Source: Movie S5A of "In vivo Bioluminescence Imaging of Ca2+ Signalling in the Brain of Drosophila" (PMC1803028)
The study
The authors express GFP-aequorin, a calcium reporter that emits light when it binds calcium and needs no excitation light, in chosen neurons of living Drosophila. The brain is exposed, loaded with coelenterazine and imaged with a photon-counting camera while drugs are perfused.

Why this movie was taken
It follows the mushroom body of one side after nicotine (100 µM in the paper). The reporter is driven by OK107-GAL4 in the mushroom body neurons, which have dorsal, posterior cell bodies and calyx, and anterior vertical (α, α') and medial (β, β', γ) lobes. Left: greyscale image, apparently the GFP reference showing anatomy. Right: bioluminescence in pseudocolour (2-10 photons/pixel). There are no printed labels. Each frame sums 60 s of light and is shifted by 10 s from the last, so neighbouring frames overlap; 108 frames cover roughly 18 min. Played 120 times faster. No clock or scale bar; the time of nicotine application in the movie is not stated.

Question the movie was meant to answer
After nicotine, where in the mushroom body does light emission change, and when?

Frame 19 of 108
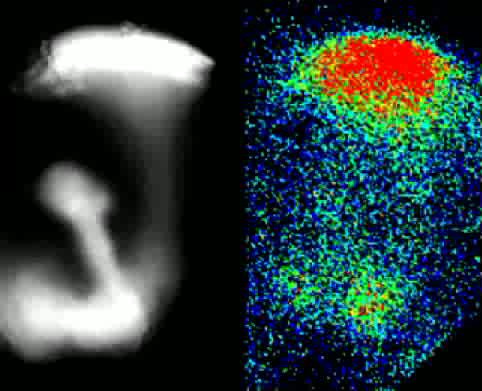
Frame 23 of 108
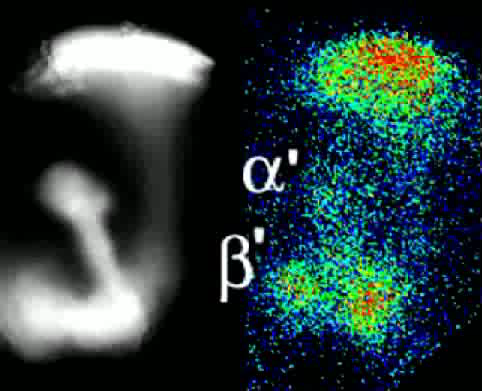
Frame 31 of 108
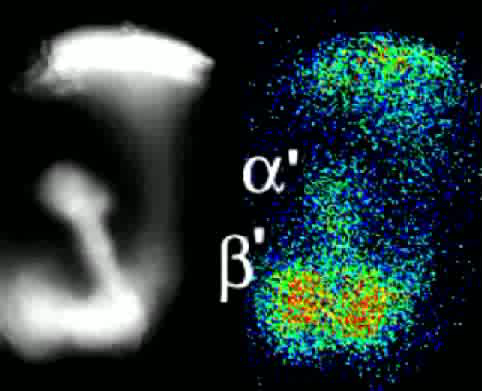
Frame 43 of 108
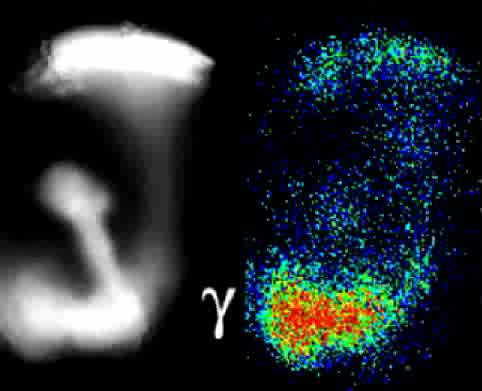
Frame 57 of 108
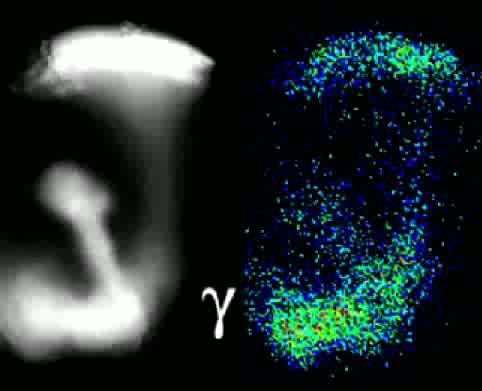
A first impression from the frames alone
One nicotine exposure produces three successive lobe patterns over minutes, as though Kenyon cell classes take turns. Seen: emission is vertical plus medial (frames 22-34), then a saturated medial band without a strong vertical branch (40-52), then paired vertical and medial columns (61-85). Each pattern grows while the previous one declines. Captions name them α'/β', γ and α/β. Established: α'/β' cells have been reported to reach spike threshold more easily, Kenyon cells release acetylcholine, and the APL neuron inhibits Kenyon cells broadly. Inference: the order could reflect excitability, class-specific store release, or a relay in which one class excites or disinhibits the next. Dose arrival at different depths is the main alternative. Axonal conduction in milliseconds cannot explain the spacing. The authors captioned the order, so the unexplained part is its cause.

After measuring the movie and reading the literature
Fly memory-centre lobes light up in turn
In one fly, the lobes of the brain's memory centre glowed with calcium one after another over several minutes after nicotine. The paper already reports this order, and its cause is untested.

In this fly, nicotine is followed by three patterns of light in the mushroom body. As the calyx response fades, a lateral vertical branch and two medial spots appear; then a medial band; then a vertical column 15 pixels nearer the midline side of the frame with a medial partner. Regional peaks fall at unique images 14-17, 23 and 36-39, and factorisation recovers the same maps. The patterns overlap: the beta-tip and heel regions each have early and late peaks.

The paper reports this order in a titled Results section, two captions and Fig 3E, which shows this very fly. The observation is therefore real and not new.

The clock should be corrected. Frames are duplicated, giving 54 images, and a noise-overlap test that recovers the stated settings of S4 and S5B points to about 15 s per image here, or a shorter window than stated. The recording lasts roughly 9-13.5 min.

A general rota of cell classes is less secure. The full order is clear in 1 of 3 nicotine-only movies. In S5B the alpha' tip and medial lobe rise together, so no separate gamma step can be resolved, and the corresponding panel of Fig 3E is mainly vertical tip and junction. In S4 the vertical tips precede the medial lobes on both sides, by about 5-6 frames by peak, and no alpha/beta phase follows. No comparable sequence is visible with thapsigargin, in dunce or with KCl, though the thapsigargin field is cropped.

The cause is untested. Store-dependent release with regional latency fits best: the paper finds the late peak reduced by thapsigargin and unchanged by TTX. Those drugs were scored on amplitude, so they do not establish what times the sequence, and a non-spiking relay remains possible. Drug arrival or clearance is not excluded. Adjacent vertical bundles peaking 25 images apart speak against it, but scattered calyx light hides early lobe onsets.

I also tested whether branches of one class rise together. Alpha leads beta by about 135 s at half-rise in S5B, but in S5A the sign is reversed by 2-3 images. With one fly each way, this supports no branch rule.

The nearest other work opened, PMC4596083, describes one medial-lobe peak of about 55 s at lower nicotine. What remains open is the cause and how often the order occurs. Seen: the three patterns in one fly. Inferred: cell classes and mechanism. Imaging one class at a time after a fast nicotine step would be the decisive test.

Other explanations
1. Relay or disinhibition between Kenyon cell classes: about 15%. For: each S5A pattern falls as the next rises; acetylcholine also evokes a late response (Fig 3D). Against: TTX did not change amplitude. Non-spiking release is not excluded, and order under TTX is not shown.
2. Class excitability alone: about 10%. For: the primed lobes lead in S5A. Against: TTX insensitivity; S5B shows no alpha'-to-medial lag. The lower alpha'/beta' threshold is recalled; search 33 did not surface it, so it is untested.
3. Drug arrival or clearance by depth or flow: about 15%. Against: alpha' and alpha lie 15 px apart but peak 25 images apart; left and right match in S4 within one frame for tip and medial peaks. Mixed: the S4 junction peaks are 29 and 26, with wide ranges (20-30, 25-35). I withdraw my earlier argument that nicotine acted everywhere at once, because scatter hides early onsets. Flow direction and depth are unknown (Fig S1 shows bath perfusion only).
4. Aequorin consumption and display clipping shaping the declines: about 15%. It could shape falls but does not easily make new late onsets. Fig 3C shows a second, smaller late response after a second dose.

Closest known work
PMC1803028 (opened; the source): same fly, same order, same labels. What it leaves is only the cause, the between-fly consistency and regional latency statistics.
PMC4596083 (opened by passages): same driver and reporter, 25 uM nicotine, a different preparation; a single medial-lobe peak about 10 s after onset, lasting about 55 s. The passages read mention no late sequence; I did not read the whole paper.
PMC7541083 (abstract only): local APL inhibition and compartmental Kenyon cell activity; no nicotine and no minutes-long order.
PMC6641838 (abstract only): muscarinic type A receptors inhibit Kenyon cells, with the gamma class important; no sequence.

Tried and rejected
Frame splicing: frames are paired duplicates, not splices.
Sample drift: not directly measurable because the reference is a still; the calyx rim keeps its place in averages while lobe patterns change.
18-min time base: rejected, with S4 and S5B as positive controls.
Single fading pattern: one NMF component leaves half the S5A variance.
Outline overlays causing the S5B lag: rejected, the lag survives their removal.
Primary response reaching all lobes: cannot be shown, because background is as bright.
Controls: in S6 the visible right lobe regions give no clear second rise, only a flat shoulder of 0.23-0.25 in one; S7 lobes fall to about zero after nicotine and respond to KCl.
Ten literature searches found no other report of this sequence.

